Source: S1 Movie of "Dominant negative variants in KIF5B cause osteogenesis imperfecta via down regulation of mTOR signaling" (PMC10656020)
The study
The authors found heterozygous variants in KIF5B, which encodes a kinesin-1 heavy chain, in people with a skeletal disorder. They put one of them (p.Thr87Ile) into the matching position (Thr90Ile) of the C. elegans orthologue, unc-116, by CRISPR/Cas9 editing and tested the worms' development, body length and movement, as well as mitochondrial transport in neurons.

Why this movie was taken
It is the control recording for the swimming (thrashing) assay, to be set beside a movie of a variant heterozygote. It shows a wild-type worm (strain VC2010, the parental line used for editing). In the assay, late L4 worms were kept for 24 h, moved to an assay plate, covered with 1 mL PBS, left 30 s to adapt, then filmed; speed was measured with WormLab software. Single panel, greyscale, no fluorescent marker; the worm appears dark on a light background. The label reads 'Wildtype'; the printed clock runs from 00:00 to 00:29 s (420 frames, so about 14 per second if evenly spaced). Scale bar 500 µm.

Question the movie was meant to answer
How does a control worm move in liquid, in body posture, rhythm and speed?

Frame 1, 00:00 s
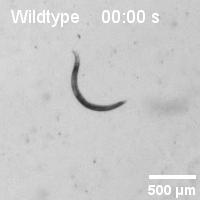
The system is a swimming worm: a chain of motor neurons driving body-wall muscle against a pressurised, elastic cuticle. In *C. elegans*, cholinergic motor neurons along the nerve cord contract muscle on one side, dorsal or ventral, while GABAergic neurons relax the opposite side. Stretch feedback helps pass each bend along the body. In water, adults are known to replace the S-shaped crawl with longer, faster, C-shaped bends, at roughly two cycles per second. Kinesin-1, whose heavy chain is UNC-116, carries mitochondria and other cargo along axons, so impaired transport could plausibly weaken this output. This wild-type animal sets the baseline for posture, rhythm and speed.

The worm is now bent into one broad C, as expected for swimming: muscle along one side is probably shortened over most of the body, with only a slight opposite curve near the paler end. It measures about 1 mm along its midline, fitting a young adult. The dark trunk is mostly light-blocking intestine and gonad. The pale end is probably the head, where the pharynx is more transparent, and its smeared tip suggests that it is moving. One frame cannot give rhythm, speed or direction.

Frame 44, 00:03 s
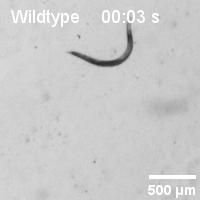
The worm swims forward by sending alternating dorsal and ventral bends from the pale end to the dark, tapered end, so the pale end is the head. Each bend starts behind the head, sweeps back and runs off the tail while the next, on the opposite side, is already forming in front. The body therefore passes from one C through an S to the opposite C about every quarter second, or 1.7-1.8 full cycles per second. At this scale viscous drag dominates, so thrust probably comes from the rearward wave, with the body resisting sideways slip more than lengthwise slip.

The worm also steers from the start. Bends toward one side close to about 120-210 degrees, while the opposite ones stay near 95-115, and the body axis rotates roughly 110 degrees toward the deeper side in 3 s, 15-25 per cycle. Muscle on that side is probably driven harder or longer; the view does not show whether it is dorsal or ventral. The cycle-averaged centre moves at 0.2 mm/s along this curved path, or about 0.17 mm/s in a straight line.

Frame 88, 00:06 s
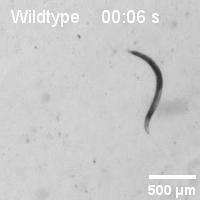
The worm keeps circling while it swims: its heading swings about 90 degrees in 3 s, toward the same side as before. This is a true turn rather than a change of bend phase, because it remains when each full cycle is averaged. Bends toward the turn reach about 110-170 degrees against 100-120 for the opposite ones, and the axis gains roughly 10-25 degrees per cycle. Muscle on one side is therefore probably still driven harder, with the difference varying from stroke to stroke.

The oscillator itself is steady. Every bend travels from head to tail, opposite sides strictly alternate, and the rate holds near 1.8 cycles per second, in the range expected for swimming adults. The body advances at 0.2 mm/s, the same pace as in the first 3 s, so the worm has not sped up and the turn has not slowed it.

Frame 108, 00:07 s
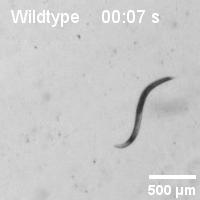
The motor circuit alternates dorsal and ventral muscle without a missed stroke: the main bend changes side about every quarter second, six times in 1.4 s, giving roughly 1.8 cycles per second. Each bend again forms behind the head and runs to the tail. Stretch feedback and cross-inhibition probably help keep the sides in opposition, though the movie cannot show them directly.

Both sides bend fully, so neither looks weak or uncoordinated, but they are not equal. Bends toward the turn reach about 130-160 degrees and the opposite ones 90-105. The heading swings nearly 50 degrees over this interval, so the worm is still circling toward the deeper side.

The body advances 0.26 mm in 1.4 s, again near 0.2 mm/s, with a stroke-to-stroke period of 0.54-0.59 s.

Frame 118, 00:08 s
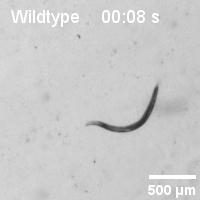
The worm completes a little more than one cycle, and here its two muscle sides act almost equally. A bend toward the turning side peaks near 115 degrees, the opposite bend that follows also reaches about 115, and the next is about 100. The heading correspondingly changes by only about 10 degrees per cycle, about half the rate at the start of the recording, which supports unequal muscle drive as the main cause of the turn.

Each bend starts just behind the head, moves into the mid-body and then the rear third, while the head already curls the other way. Motor neurons are therefore probably activating body-wall muscle in sequence, with each segment's bend, sensed as stretch, helping recruit the one behind. Rhythm generators in the head and along the nerve cord may both contribute.

Matching poses recur after about half a second, close to 1.9 cycles per second. The body advances only about 0.1 mm per cycle, still 0.2 mm/s. A bend crosses most of the body in roughly a third of a second, so the wave far outruns the animal, as expected when a slender body slips in thin fluid.

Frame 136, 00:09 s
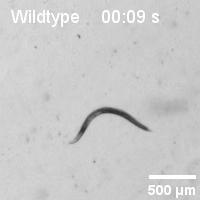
The worm keeps its head-to-tail swimming wave running without a pause or reversal. A bend that forms just behind the head reaches mid-body about 0.2 s later, and its successor, on the opposite side, then occupies the front half. The rate is about 1.9 cycles per second, so the rhythm is steady.

From the delay between front and rear bending, the wavelength is about 1.6 body lengths, so only some 0.6 of a wave fits on the animal at once. That is why one bend at mid-body makes a broad C, and an S appears only while one bend leaves the tail as the next enters from the head. Crawling worms are known to use waves shorter than the body, and swimmers in thin fluid longer ones [PMC4277086]; low resistance probably lets stretch feedback spread each bend over more muscle.

The animal advances head first at 0.2 mm/s, with no loss of pace. Its axis rotates about 35-40 degrees toward the same side, the turn per cycle growing from about 14 to 22 as bends toward the turn deepen again, from about 100 to 125 degrees.

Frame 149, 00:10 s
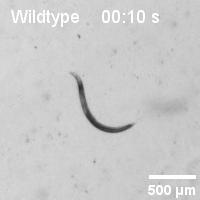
The worm is turning as it swims, without breaking its rhythm. Each bend still arises behind the head and runs tailward, and the head curls the other way before that bend has left the rear body. Similar poses return after about half a second, so the rate holds near 1.85 cycles per second.

The two sides are clearly unequal: bends toward one side close into a deep C of about 155-160 degrees, while those toward the other make a shallower arch of 95-100. The body axis swings 20-25 degrees per cycle toward the deeper side, strengthening the earlier steering idea. Head motor neurons could supply this asymmetry: SMD neurons drive head bending, and losing the dorsal pair makes crawling worms circle ventrally [PMC6010301]. Alternatively, one muscle side may simply be driven harder along the body; the view does not reveal which side is ventral.

The worm gains about 0.1 mm per cycle, or 0.2 mm/s, so turning has not cost it speed.

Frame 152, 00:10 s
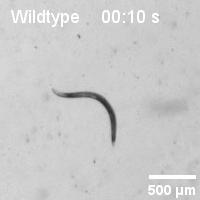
The worm completes most of a half-stroke, passing the main bend from one muscle side to the other without a pause. In about 0.2 s the old bend runs off the tail while an opposite bend, begun just behind the head, grows and moves to just past mid-body. This speed fits a rhythm of about 1.8-1.9 cycles per second.

The head leads each switch: its tip already curls toward the next side while the new bend is still in mid-body, and the tail straightens and follows last. This order fits a head rhythm passed tailward, probably with stretch-sensitive motor neurons recruiting the muscle behind, although a passive elastic tail would also lag.

The imbalance between sides continues. The bend now leaving was about 155 degrees deep when it crossed the middle of the body and has relaxed to about 120 in the rear half, while the opposite bend peaks at only about 95. Too little of the cycle is covered to separate forward progress from the swing of the body.

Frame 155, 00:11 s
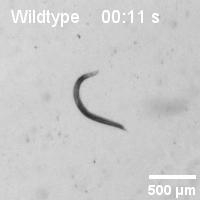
The worm makes the next half-stroke, and the head again sets it up. In about 0.2 s, the slight curl at the head grows into a deep bend over the front half while the old, opposite bend shrinks and runs off the tail, leaving the rear body nearly straight. New contraction in front therefore overlaps relaxation behind, so the body passes through an S before closing into a C. The points where curvature changes sign travel rearward at about 3 mm/s, some fifteen times the net swimming speed.

The new C turns through about 145-160 degrees, against roughly 95 for the old bend at its deepest. This is the same side imbalance as in the strokes before. Swimming worms are also known to bend more strongly in front, but that alone would deepen both sides equally.

The head tip sweeps about 0.5 mm, mostly stroke rather than progress, so any speed measurement depends on the body point tracked and the averaging time.

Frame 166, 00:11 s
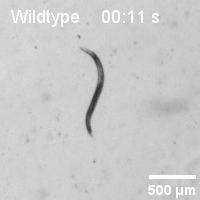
The worm runs through nearly one and a half swimming cycles without a pause, keeping its bend imbalance. The deep C leaves by the tail as the head curls the other way. That opposite bend crosses the body in turn, and the first side then forms a new C. Matching phases recur after roughly 0.55-0.6 s, near 1.75 cycles per second, and the interval closes in an S with the next bend already behind the head.

Successive Cs on one side turn the body through about 150-160 degrees, but the opposite bends only through about 95-110, each taken at its own peak. Position along the body therefore does not explain the difference. Muscle on one side is probably driven harder or longer, and the body axis swings 15-25 degrees per cycle toward that side.

The cycle-averaged centre still moves at about 0.2 mm/s along its curved path, so uneven strokes turn the animal without costing it pace.

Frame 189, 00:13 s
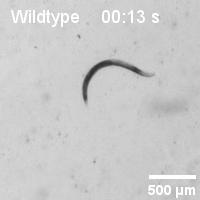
The worm tightens its turn while its swimming rhythm continues. Bends toward the turning side start near 130-150 degrees and then reach about 185-190 in two successive strokes, whereas the opposite bends stay at 80-110. The body axis swings about 15 degrees in the first cycle and then 22-31 per cycle, nearly 70 in all, toward the deeper side.

Each bend still arises behind the head and travels tailward while the head tip starts the opposite curl. The two deepest strokes also take longer: their cycles last about 0.59-0.60 s, against 0.54 s for the shallower stroke before them. A deeper contraction on one side therefore seems to delay the switch to the other, as expected if stretch or curvature feedback helps time the reversal, although stronger and longer neural drive would look the same.

The body advances at about 0.16-0.19 mm/s, slightly slower than before. The tightest strokes thus trade a little progress for rotation.

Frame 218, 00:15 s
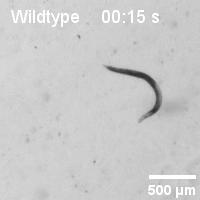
The worm sustains its turn for about 2 s while the swimming rhythm runs on. With shallower strokes the cycle shortens again, from 0.60 s in the deepest stroke just before to 0.53-0.55 s, so the rate returns to 1.8-1.9 per second. The body axis swings about 18-22 degrees per cycle toward the same side, less sharply than during those deep strokes.

Taken at their own peaks, bends toward the turn reach about 120-140 degrees, while the opposite bends reach 95-100. The bias therefore lasts over several strokes, which probably reflects steady extra drive to one muscle side, or weaker drive to the other, added to an otherwise regular oscillation. It is strongest behind the head, where curvature averaged over time leans toward the turning side, and nearly absent at mid-body. The movie cannot identify the neurons responsible.

The body still advances head first at about 0.18-0.2 mm/s, so this control worm steers with little loss of speed or coordination.

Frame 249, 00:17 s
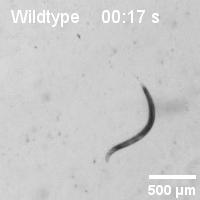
The worm eases out of its turn without stopping it, as stroke asymmetry fades while the rhythm runs on. The rate stays between about 1.8 and 2.0 cycles per second, quickest when the bends toward the turn are shallowest.

Those bends shrink from about 140 degrees to between 105 and 115, while the opposite ones hold at 90-100, so the two sides approach each other. The axis swing falls with them, from about 18 degrees per cycle to about 13, and adds roughly 60 degrees to the heading over the interval.

Steering drive therefore probably weakens gradually, without resetting the oscillator, and it weakens on one side only, since the opposite strokes barely change. The responsible neurons remain unknown. The head still curls ahead of each new stroke, and the body advances head first at about 0.2 mm/s, so speed is little affected by the changing bias.

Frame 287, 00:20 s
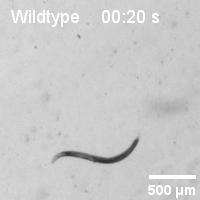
The worm holds a steady swimming rhythm of about 1.8-1.9 cycles per second while its steering bias is at its weakest. Bends toward the turn fall to about 90-105 degrees near 19 s, while the opposite bends deepen to 110-130, so for about three strokes the usual imbalance is level or reversed. By the end of the interval the turning side is again the deeper one, at about 130 against 97.

The turn slows to 5-8 degrees per cycle when the opposite bends are deepest, then recovers to about 13-16. It never changes direction, and the heading gains about 50 degrees in all. This tracks the balance between the two sides, supporting unequal muscle drive as the cause, but bend depth is not the whole story: the front of the body still curves slightly toward the turning side on average, so a small head bias or fluid forces may keep the path curved.

The body centre moves about 0.5 mm head first, or 0.2 mm/s. The control animal thus sustains its pace without visible fatigue or loss of coordination.

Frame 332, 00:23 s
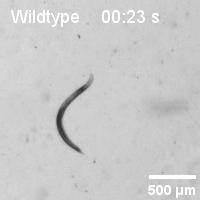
The worm strengthens its turn again: the body axis swings about 100 degrees over the interval, 15-23 per cycle, toward the same side as before. Bends toward the turn reach about 115-135 degrees against 90-110 for the opposite ones, and one stroke near 21 s closes to about 180. Stronger or longer drive to one muscle side therefore remains the probable cause.

The rhythm carries on at about 1.8-1.9 cycles per second, with one exception that fits the earlier pattern. The cycle holding the deepest stroke lasts 0.60 s, while its neighbours last 0.52-0.55 s, and the next stroke is back to normal depth and timing. Bend depth and stroke duration thus change together from one stroke to the next rather than drifting.

The body centre follows a curved path at 0.2 mm/s, or about 0.18 mm/s in a straight line. Steering at this strength costs little speed.

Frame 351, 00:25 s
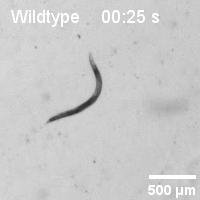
The worm keeps turning because one muscle side bends the body much more strongly than the other, and that side is deepening. Peaks toward the turn rise from about 135 degrees to 165 and then 175 in three successive strokes, while the opposite bends reach only about 95-105. The body axis swings about 18 degrees per cycle toward the deeper side. The turn is therefore better explained by unequal muscle drive than by drift in the fluid, though its neural source remains unseen.

Bends still begin behind the head and leave by the tail on alternating sides, but the rhythm is slowing with depth. The cycle lengthens from 0.53 s to about 0.60 s, or from 1.9 to 1.7 per second. The extra time falls in the deepening stroke, while the opposite one keeps its usual length.

The body centre advances at about 0.17-0.18 mm/s, a little below the earlier 0.2. Longer, deeper strokes account for the slower beat, so it need not mean fatigue.

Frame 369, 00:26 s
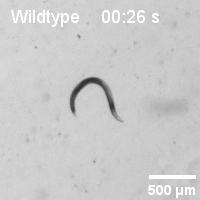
The worm interrupts its regular stroke with a much sharper turn. It first completes about one ordinary cycle, with a turn-side bend near 170 degrees. Then muscle on that side stays contracted, the trunk curls through nearly 290 degrees, and the head points back toward the tail. The opposite bend is unchanged at about 105. The coil reopens within about 0.2 s as the head curls the other way, with no reversal seen.

The coil is a stroke held longer as well as driven deeper. The head stays bent toward the turn for about 0.6 s, against 0.4 s in the strokes just before, and the whole cycle lasts 0.9 s rather than 0.6. This continues the earlier link between depth and duration at its extreme. The body axis swings about 37 degrees in that cycle, the largest of the recording, and forward speed falls briefly to about 0.1 mm/s.

The shape resembles an omega turn made without a preceding reversal. In crawling worms RIV and SMB are among the neurons associated with turning [PMC10617738], but the bend's side and the neurons are unidentified here. Prompt recovery argues against uncoordination.

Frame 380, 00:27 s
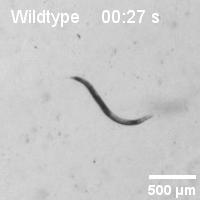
The worm returns to ordinary swimming after its sharp turn, completing a little over one cycle with no pause or reversal. The deep bend leaves by the tail while the opposite bend, already begun at the head, moves back to mid-body. A fresh bend toward the turn then grows at the head and follows it, so the head-to-tail wave survived the coil intact.

Steering persists. The next bend toward the turn reaches about 180 degrees, well below the coil's 290 but as deep as the strokes before it, and far above the roughly 100 of the opposite bend. The body axis swings about 30 degrees in the cycle that leads out of the coil. The coil was therefore probably a brief extreme on top of a strong side bias that continues.

The cycle now lasts about 0.61 s, or 1.6 per second, with the extra time in the deep stroke. Net headward progress is back at about 0.2 mm/s, showing that the turn interrupted propulsion only briefly and supporting a controlled manoeuvre over a motor fault.

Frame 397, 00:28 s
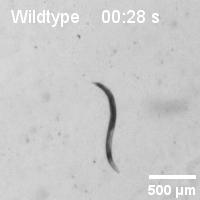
The worm keeps swimming through two more cycles while tightening its turn, because muscle on one side again bends the trunk far more than the other. Two successive bends toward the turn reach about 190 and then 210 degrees, whereas the opposite bends between them reach only 95-105. Strong drive to one side thus recurs over several strokes, with the earlier coil as its extreme. In the second deep bend the head curls further back toward the trunk, fitting stronger front-body muscle drive, though its neural source remains unseen.

Both deep bends pass rearward and reopen into S shapes. The two cycles last about 0.61 and 0.66 s, or 1.5-1.65 per second, the longer one holding the deeper bend. The strokes toward the turn take about 0.34-0.39 s each and the opposite ones about 0.26 s, so the slowing belongs to one side only.

The body axis swings about 18 and then 27 degrees in successive cycles while the body gains about 0.17 mm/s, a little slower than early on. Unlike the coil, these deep strokes largely preserve propulsion, supporting controlled steering.

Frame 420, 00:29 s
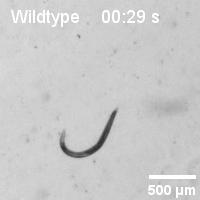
The worm ends the recording still swimming through a tight turn, its head-to-tail wave intact. Bends on alternating sides arise behind the head and travel tailward over about two and a half cycles, at 1.6-1.7 per second, below the 1.8-1.9 of most of the recording.

Strokes toward the turn stay deep: two in a row reach about 195-200 degrees, and a third has already passed 150 in the front half as the movie stops. The opposite bends between them reach about 80 and then 110, no weaker than usual on average. The axis swings about 26-28 degrees per cycle, among the sharpest steady turning seen. Drive to one muscle side therefore remains strong and is probably held longer in each stroke, which would also account for most of the slower beat.

The body advances at about 0.18-0.19 mm/s. Sustained propulsion and full-depth bends on both sides argue against fatigue. They set the control baseline, but reveal nothing directly about UNC-116 transport.

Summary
A wild-type worm swims by passing dorsal-ventral bends from head to tail, from the first second to the last. Motor neurons probably contract body-wall muscle on one side and relax the other, with stretch feedback helping recruit each segment. No stroke is missed in about 53 cycles and no reversal occurs. Each bend crosses most of the body in about a third of a second, at 3 mm/s, roughly fifteen times faster than the animal advances. The rhythm is 1.7-1.9 cycles per second until 24 s.

The worm circles throughout, always toward the same side: its heading rotates about 2.7 full turns in 30 s. Bends toward the turn usually reach 110-200 degrees and the opposite ones about 100. The bias is weakest near 19 s, when the opposite bends are briefly the deeper, and strongest after 24 s. At 26 s the worm makes one sharp coil of nearly 290 degrees lasting a single prolonged stroke, then resumes swimming at once. It is still swimming at 29 s, at about 1.6 cycles per second. UNC-116 and mitochondria are not visible, so their part in this output remains outside the movie.

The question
The movie answers clearly for this one animal, and only partly for control worms in general. Posture alternates between C and S shapes; the wavelength is about 1.6 body lengths, so some 0.6 of a wave is on the body at once, as known for swimming, where the wave is longer than the worm [PMC4277086]. The 9 s and 13 s frames show opposite main bends, and the 23 s frame shows an S with the head already counter-curved. Rhythm is regular at 1.7-1.9 cycles per second, slowing from 24 s as strokes toward the turn deepen. Headward speed along the curved path is 0.2 mm/s, falling to 0.16-0.19 in the tightest turning and to about 0.1 during the coil. WormLab speed may differ with the body point tracked. In the companion recording one variant heterozygote bends slowly and stays coiled for seconds, unlike this animal, but a variant effect needs more worms. In other work, degrading UNC-116 impaired swimming, and degrading it in neurons alone disrupted locomotion [PMC13070256].

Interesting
1. The worm circles for the whole recording, on loops of roughly 0.7-0.9 mm across. The bias is concentrated behind the head and almost absent at mid-body for much of the movie. This could reflect ventral-dorsal bias in head-muscle drive, or an effect of the shallow liquid. Confidence in the bias is high, in its cause low. Marking the vulva side and changing liquid depth would test it; so would SMD silencing, since losing SMDD makes crawling worms circle ventrally [PMC6010301].

2. The 26 s coil kept the head bent for 0.6 s instead of 0.4, halved progress briefly, and left the wave intact. It may be an omega-like manoeuvre without a reversal; confidence is moderate. Imaging or silencing turning-associated neurons such as RIV and SMB [PMC10617738] during swimming would test this.

3. Bend depth sets stroke time. Across the recording, cycles with a deeper bend toward the turn last longer (rank correlation about 0.9, and 0.86 before 24 s alone). Only the deep stroke stretches, from about 0.26 s to 0.34 s or more, while the opposite one stays near 0.27 s. Late cycles fall close to the earlier trend, so deeper turning explains most of the slowing and fatigue is less likely. Confidence in the link is high for this worm. Curvature feedback may time each reversal, or longer drive may cause both. Brief optogenetic muscle inhibition within a stroke could separate them, in control and variant animals.

